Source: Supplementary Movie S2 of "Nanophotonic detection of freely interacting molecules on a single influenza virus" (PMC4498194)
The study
The authors hold single particles in a near-field optical trap on a photonic crystal resonator inside a microfluidic channel. They track each particle's Brownian motion to study antibody interactions in free solution, without immobilising either partner.

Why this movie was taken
It documents the affinity assay named on its title card, a human influenza A (H1N1) virus with anti-influenza IgG, by light-scattering imaging. The virus is purified, UV-inactivated swine-origin A/California/4/2009, about 100 nm across; the antibody is a mouse monoclonal IgG. There is no fluorescent label: grey-level brightness is evanescent laser light scattered into a 40x objective and a CCD camera, from the particle and from the background. In the assay, position is recorded before and after about 30 min with antibody. Text cards and on-screen captions mark the stages. The movie's frame interval, playback speed and scale are not given; whether frames between those seen have several panels is unknown.

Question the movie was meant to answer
How does a single trapped virus move in the trap, and does that motion differ after exposure to the antibody?

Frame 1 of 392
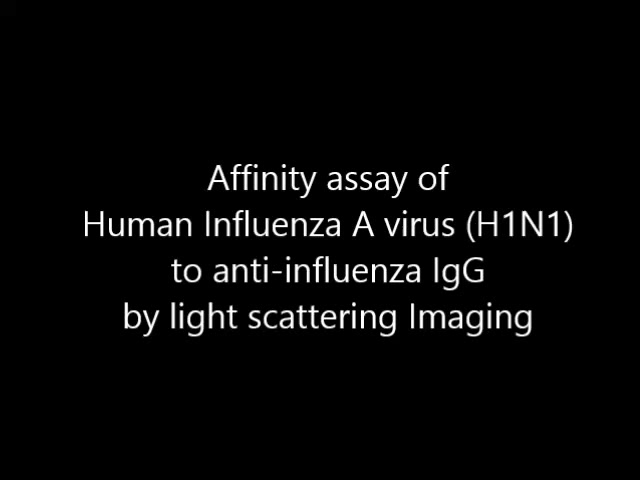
The system is a single influenza A (H1N1) virion and the IgG that recognises it, both free in solution. The virion, about 100 nm across, is a lipid envelope around a segmented RNA genome. From other work, such particles carry several hundred surface spikes, mostly haemagglutinin, which binds sialic acid on host cells, and fewer neuraminidase, which cleaves it. UV damages the genome so the virus cannot replicate, but usually leaves many surface epitopes intact, so antibody can still bind. The monoclonal's target is not named here; haemagglutinin is a likely guess.

The inactivated virion has no motor, so any jitter will come from water molecules striking it, while the optical gradient force pulls it back toward the trap centre. Bound IgG, roughly 10 nm long and 150 kDa, should thicken the particle's shell, raising its drag and its polarizability. Greater polarizability stiffens the trap, so an antibody-coated virion should diffuse more slowly and wander over a narrower range. The assay tests this by comparing motion before and after about 30 min with antibody; changes in laser power or particle aggregation could mimic the effect.

For now the frame is only the title card naming virus and antibody: no virion is visible, and neither trapping nor binding can be judged yet.

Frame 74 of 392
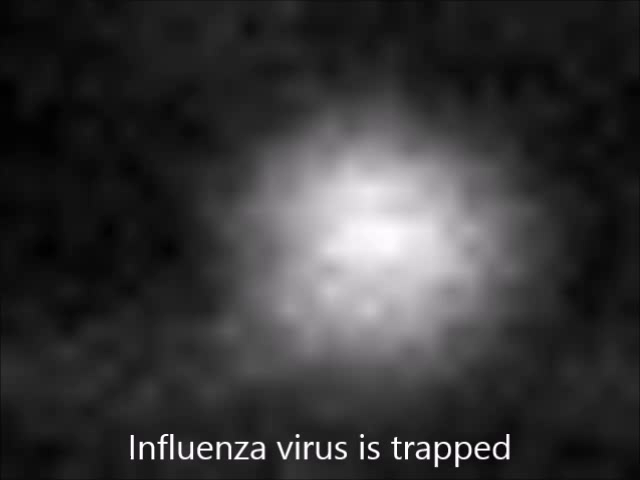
A single virion now sits in the optical trap, as the caption states, and scatters the evanescent light as one bright, diffuse spot. Its protein, lipid and RNA are optically denser than water, so the field polarizes the particle and draws it toward the most intense light. Without that pull, a 100 nm particle in water would diffuse at roughly 4 µm² per second and should soon drift away. The capture itself was not shown.

The spot's width and mottling reflect optical blur, not the viral envelope or spikes. Scattering from particles this small rises roughly with the square of their mass (for 100 nm vesicles in evanescent light, PMC8289281), so the virion stands out while a lone IgG, over a thousand times smaller, would probably be invisible here. One spot fits one virion, but a small cluster could look similar.

This is probably the bare virus, since no caption mentions antibody yet. One view of the particle cannot reveal its motion or the trap's stiffness.

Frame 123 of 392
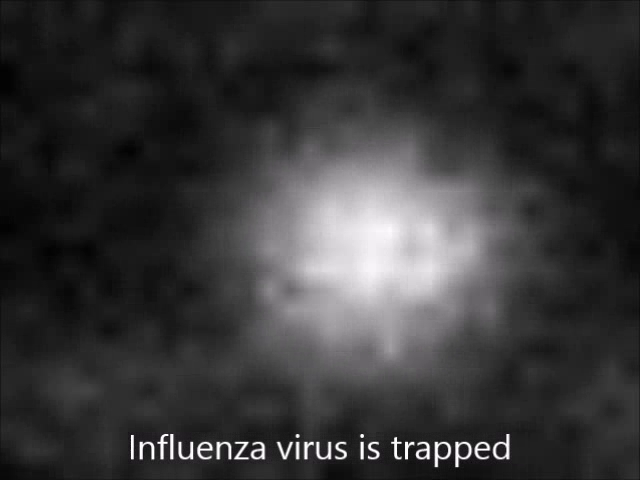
The virion remains captive, jostled by water and returned by the optical gradient force. Its scattering centre wavers by a standard deviation of about 4–6% of the spot's width, several times more than background grain would produce, and each view's position is nearly independent of the last. That is expected for confined Brownian motion rather than free diffusion or transport by flow.

Each excursion is a contest between thermal energy and trap stiffness, so the spread of positions is the bare-virus baseline for the antibody test. At typical trap stiffness, a particle this small would relax within milliseconds, so each image probably blurs many excursions together.

The virion's scattering also flickers against the background from one view to the next throughout, about threefold, rather than dipping once. It may be sampling stronger and weaker evanescent light as it moves toward and away from the surface; tethered vesicles of similar size flicker in evanescent light in a way attributed partly to such motion (PMC8289281). Light or camera fluctuation could contribute. A second virion joining should raise the contrast severalfold and lastingly, and none does; absolute brightness is no guide, because every view is stretched to its own brightest point. Nothing here indicates antibody binding.

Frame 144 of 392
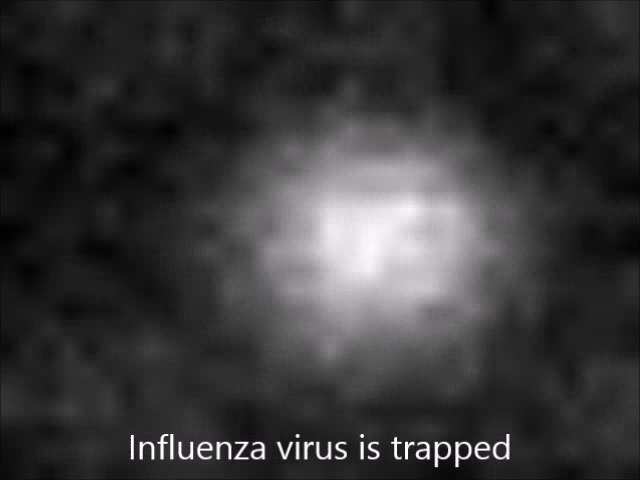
The virion stays captive and its behaviour does not change: its scattering centre wavers around the same place, over about the same range as before, with no net drift or escape. A steady baseline like this is what the antibody comparison needs, since a trap that was already tightening or loosening could pass for binding.

The virion's contrast against the background keeps flickering from view to view, falling low in several isolated views and recovering in the next. Changes this brief and frequent argue against lasting gain or loss of material; excursions from the surface or fluctuating light remain possible.

The virion probably also tumbles freely, since a 100 nm sphere in water reorients within about a millisecond. That would expose its whole envelope to any antibody arriving later, but the blurred spot cannot show rotation. The wavering is too large to be image grain, and along one axis it clearly exceeds any movement of the surrounding background. So the particle probably does move relative to the resonator rather than being rigidly stuck, although shared vibration could contribute along the other axis.

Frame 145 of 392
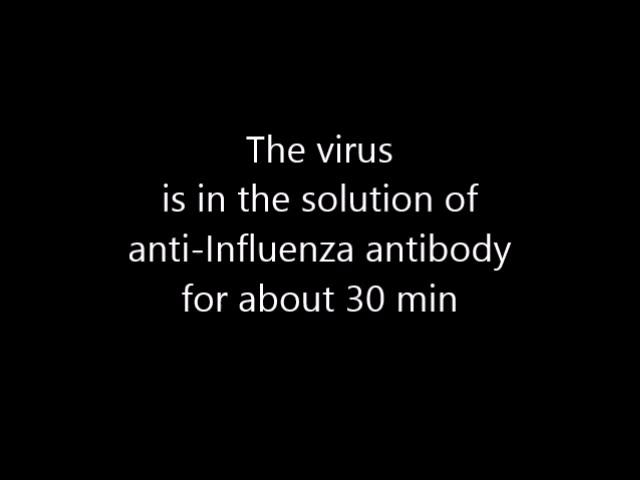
The virion is now, according to the text card, bathed in anti-influenza IgG for about 30 min, so the movie skips the period when antibody would load onto the envelope. The card also supports the earlier reading that the preceding views showed bare virus.

IgG diffuses about ten times faster than the virion, and even at 1 nM (the concentration is not given here) roughly ten or more molecules should reach the particle each second. Arrival is therefore unlikely to be limiting; how often a collision finds an epitope, and how quickly bonds break, should set the coverage. If the target is haemagglutinin, spikes lie close enough that both arms of one IgG might grip the same virion, slowing its release. IgG could instead bridge two virions.

No virion is visible, so neither binding nor uninterrupted trapping is shown. Half an hour also leaves time for laser or focus drift, or for sticking to the resonator, which would narrow motion too.

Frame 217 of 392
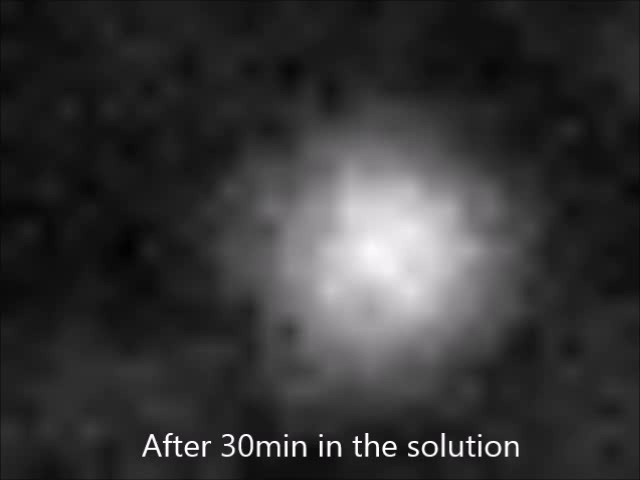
A virion is still, or again, held in the trap after about 30 min with antibody, as the caption states. It scatters as one compact spot, so any IgG on the envelope has not produced an obvious, separately resolved cluster. A bridged pair closer than the optical blur would still look single. The movie skips the incubation, so the virion's identity rests on the authors' account.

Individual IgG cannot be resolved here. Roughly 300 copies would total about 45 MDa, perhaps a quarter of the virion's own mass, raising polarizability by a similar fraction and narrowing its wandering by only about a tenth. The coat's most visible effect should instead be on scattered light, which rises roughly with mass squared (PMC8289281): such a coat would brighten the virion by about half at the same light and height. Drag acts differently: a thicker shell slows each return to the trap centre without changing how far the virion ranges at equilibrium. Partial coverage would do less.

This single view shows continued confinement, but neither binding nor tighter trapping: wandering needs many tracked positions, and brightness must be averaged against the flickering background.

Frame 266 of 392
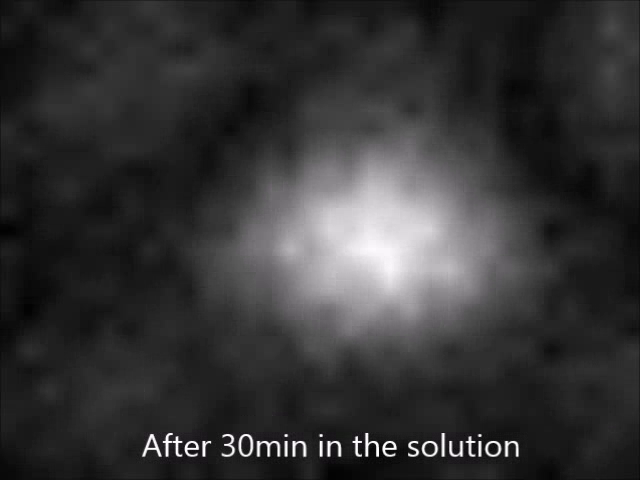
The antibody-exposed virion stays confined, still wandering around one trap position without escaping. Its excursions are about as wide as the bare virus's, 4–6% of the bare spot's width, so no tighter trapping is apparent. The whole spot sits slightly off its earlier place, but the background pattern is displaced by a similar amount, so the field of view probably moved rather than the virion's resting place on the resonator.

The spot is now about 8% narrower along one axis on average, and unchanged along the other, so it looks more oval; single views still alternate between rounder and more oval. If each exposure blurs many excursions, tighter confinement along that axis could do this, but excursions along it did not shrink. A change of focus or height is at least as likely, and nothing shows the envelope changing shape.

The virion's average contrast against the background is unchanged to within about 10%. At similar height above the surface, that argues against a heavy IgG coat, which should raise scattering by about half, and against a bridged second virion. Sparse binding, or loading offset by a change in height, remains possible. Exchange of single molecules, each about 0.2% of the light, would be hidden.

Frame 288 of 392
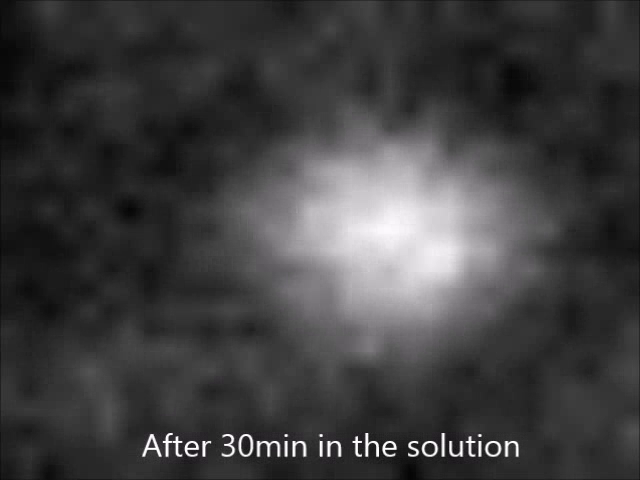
The antibody-exposed virion remains trapped and does not clearly change. Its scattering centre moves out and back by a small fraction of the spot's width. Excursions along one axis are perhaps slightly wider than before, too few views to be sure, and give no sign of a tightening trap. Bright patches within the spot rearrange from view to view, so they cannot be read as IgG clusters on the envelope. The background's grain comes and goes as before, as the virion's contrast flickers.

The virion also keeps its average contrast against the background, which gives no sign that its envelope has burst or shed much material under the laser. Nor has it gained the extra scattering that a growing antibody coat should bring.

If IgG has coated the particle, coverage is probably light and steady on this timescale, but an uncoated virion would look the same. Even a measured change in motion would need a non-matching antibody as a control, because proteins can also adsorb nonspecifically to the virion or resonator.

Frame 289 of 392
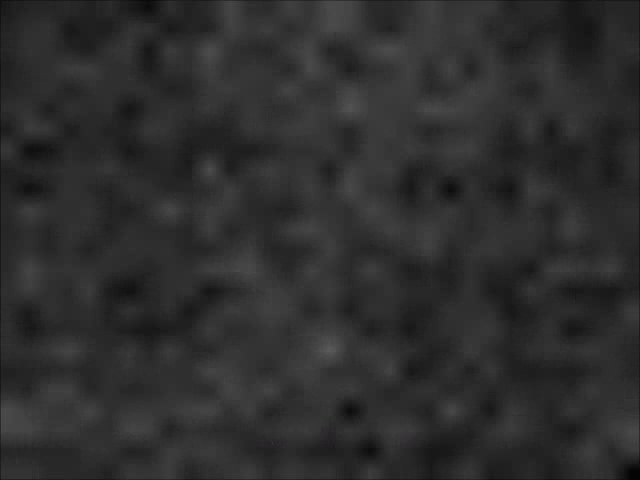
The virion no longer scatters detectable light from the trap: its spot is present in one view and gone in the next, leaving only faint grain. The caption vanishes at the same moment, so this is probably a cut to another stage of the recording, and the departure itself was not seen.

The likeliest explanation is deliberate release. With the trapping light off, the gradient force disappears and a free virion should diffuse about a micrometre within 100 ms, more slowly if coated or near the surface. However, the same light makes the virion visible, so switching it off would darken even a particle stuck to the resonator. Only an empty trap under restored light would argue against sticking. Escape, flow or an inserted background view could also explain the loss.

Antibody-driven dissociation or envelope rupture is an unlikely reading; nothing shows fragments or gradual dimming. The disappearance therefore says nothing about IgG binding.

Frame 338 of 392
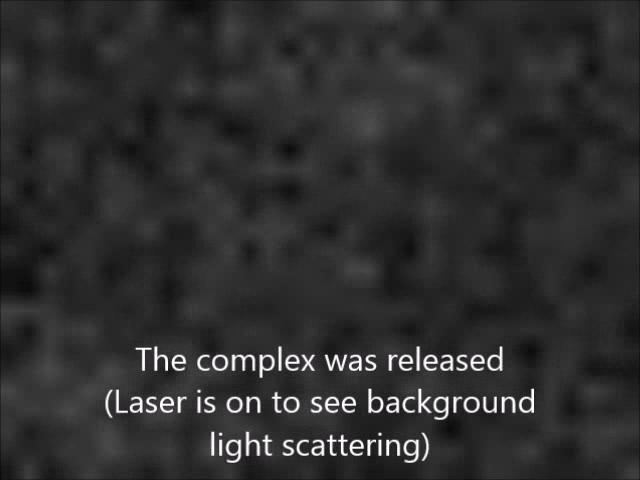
The antibody-exposed virion has left the trap, and nothing has visibly replaced it. The caption reports release and says the laser is on, so darkness from a switched-off laser, considered in my last note, does not explain these views. No compact particle spot returns. A broad, faint glow flickers in strength but keeps one place, beside where the virion sat rather than at it, so it is probably light scattered by the resonator itself.

An empty trap under light argues against the virion, or IgG on its envelope, having stuck permanently to the resonator, and so makes sticking a less likely cause of any measured slowing. Brief, weak contacts remain possible, as does lower laser power hiding a stuck particle.

Free IgG may still surround the resonator, but trapping energy scales roughly with volume: a well 10 kT deep for a virion would be only about a hundredth of kT for one antibody, too shallow to collect it. "Complex" is the authors' term; release itself does not show that IgG was bound.

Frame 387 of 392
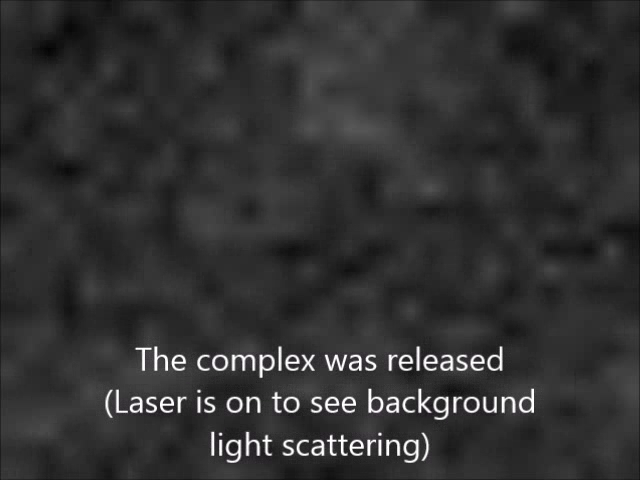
The trap stays empty: no virion returns and none replaces it. The faint glow beside the trap persists in the same place, flickering in strength, and never gathers into a compact spot, so it belongs to the resonator or its surroundings rather than to a wandering particle.

The evanescent field reaches only a few hundred nanometres into the water, so the trap catches only virions that wander very close. At an assumed billion particles per millilitre, diffusion alone would deliver roughly one a minute; an empty trap is therefore unsurprising if this interval is short, though reduced laser power could also prevent recapture.

If IgG had bound, the released virion probably carried its coat away, since high-affinity antibodies in other work often stay attached for minutes to hours. Nothing here shows that.

Overall, the movie shows a virion confined before and after antibody, wandering over about the same range and with unchanged average contrast against the background. That gives no support to a heavy coat or a tighter trap; whether IgG slowed its return to the trap centre must come from faster tracking, not these views.

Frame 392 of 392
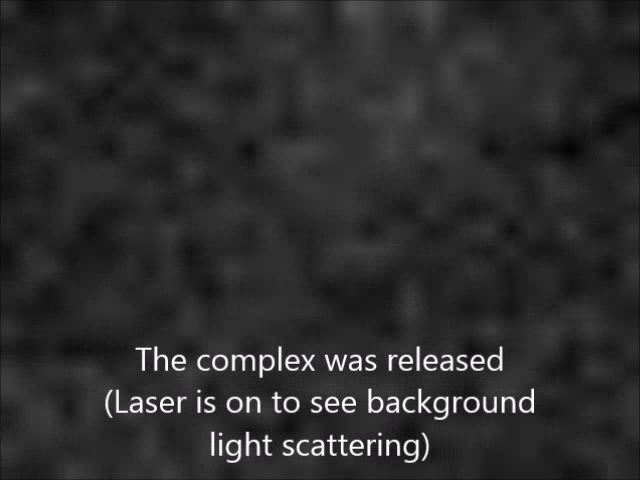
The trap remains empty to the end of the movie, and the system does not visibly change: the faint glow beside the trap is still there in most views, amid grain that changes from view to view, and nothing forms a virion's compact spot. Any free virions or IgG in the channel are therefore going unseen, probably because they are too far from the surface or, for single antibodies, scatter too weakly.

This empty background supports the earlier reading that the bright spot came from the particle rather than from the resonator alone, whose own glow is much fainter and lies elsewhere. It also suggests that confinement depended on light rather than a lasting bond to the surface, although the release itself was not shown. The released particle's fate, and whether it carried IgG, remain unknown.

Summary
A UV-inactivated influenza virion has no motor. Water molecules jostle it, while the optical gradient force at the resonator pulls it back, so its motion reflects drag and trap stiffness. Bound IgG should thicken its shell, slowing it through added drag, slightly narrowing its range through added polarizability, and brightening its scattering.

After the title card (frame 1), the bare virion is held from frame 74 to 144, wavering around one position by about 4–6% of its spot's width while its contrast against the background flickers. The card at frame 145 stands in for about 30 min with antibody, so any loading of IgG onto the envelope is not shown. From frame 217 to 288 an antibody-exposed virion, the same one by the authors' account, remains confined, ranges about as widely and keeps the same average contrast; its spot is about 8% narrower along one axis. At frame 289 its scattering is gone, probably at a cut. The trap then stays empty to frame 392 with the laser on, as the caption reports, leaving only a fixed, faint glow beside it. This suggests that light rather than permanent adhesion held the particle. Frame interval is unknown, so durations cannot be given.

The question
The movie answers this partly. A trapped virion makes small, confined excursions without net drift (frames 74–144), as expected for Brownian motion in a restoring trap. They are several times larger than image grain would produce, although shared vibration may contribute along one axis.

No tightening after antibody is detected: the spread of positions (frames 217–288) is 1.1–1.2 times the bare-virus spread, a difference within sampling error. A narrowing of a tenth, expected for a heavy coat, is about the limit of what these views could show, and blur would hide slower relaxation. Average contrast is unchanged to within about 10%, whereas a heavy coat should brighten the virion by about half at the same height. This argues against a heavy coat but not against sparse binding. Deciding needs faster tracking at known laser power, repeated virions and a non-matching antibody. The empty trap (frames 289–392) argues only against permanent sticking.

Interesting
First, the virion's contrast flickers about threefold from view to view, before and after antibody (frames 74–144 and 217–288). It may be moving through stronger and weaker evanescent light. Confidence is low, since light or camera fluctuation would look similar and every view is stretched to its own brightest point. Faster imaging with a fixed reference scatterer would separate these.

Second, the antibody-exposed spot is narrower along one axis (frames 217–288). A change of focus or height is most likely, because excursions along that axis did not shrink; tighter confinement blurred within each exposure is possible. Confidence in the narrowing is high, in its cause low. Repeating the assay with a non-matching antibody and a focus reference would test this.

Third, the exposed particle shows no lasting rise in contrast or separate cluster (frames 217–288), so it probably carries no heavy coat and no IgG-bridged second virion. Confidence is moderate: one particle is a small sample, and a change in height could offset added mass. Calibrated scattering followed through the incubation, comparing IgG with single-armed Fab, would test it.

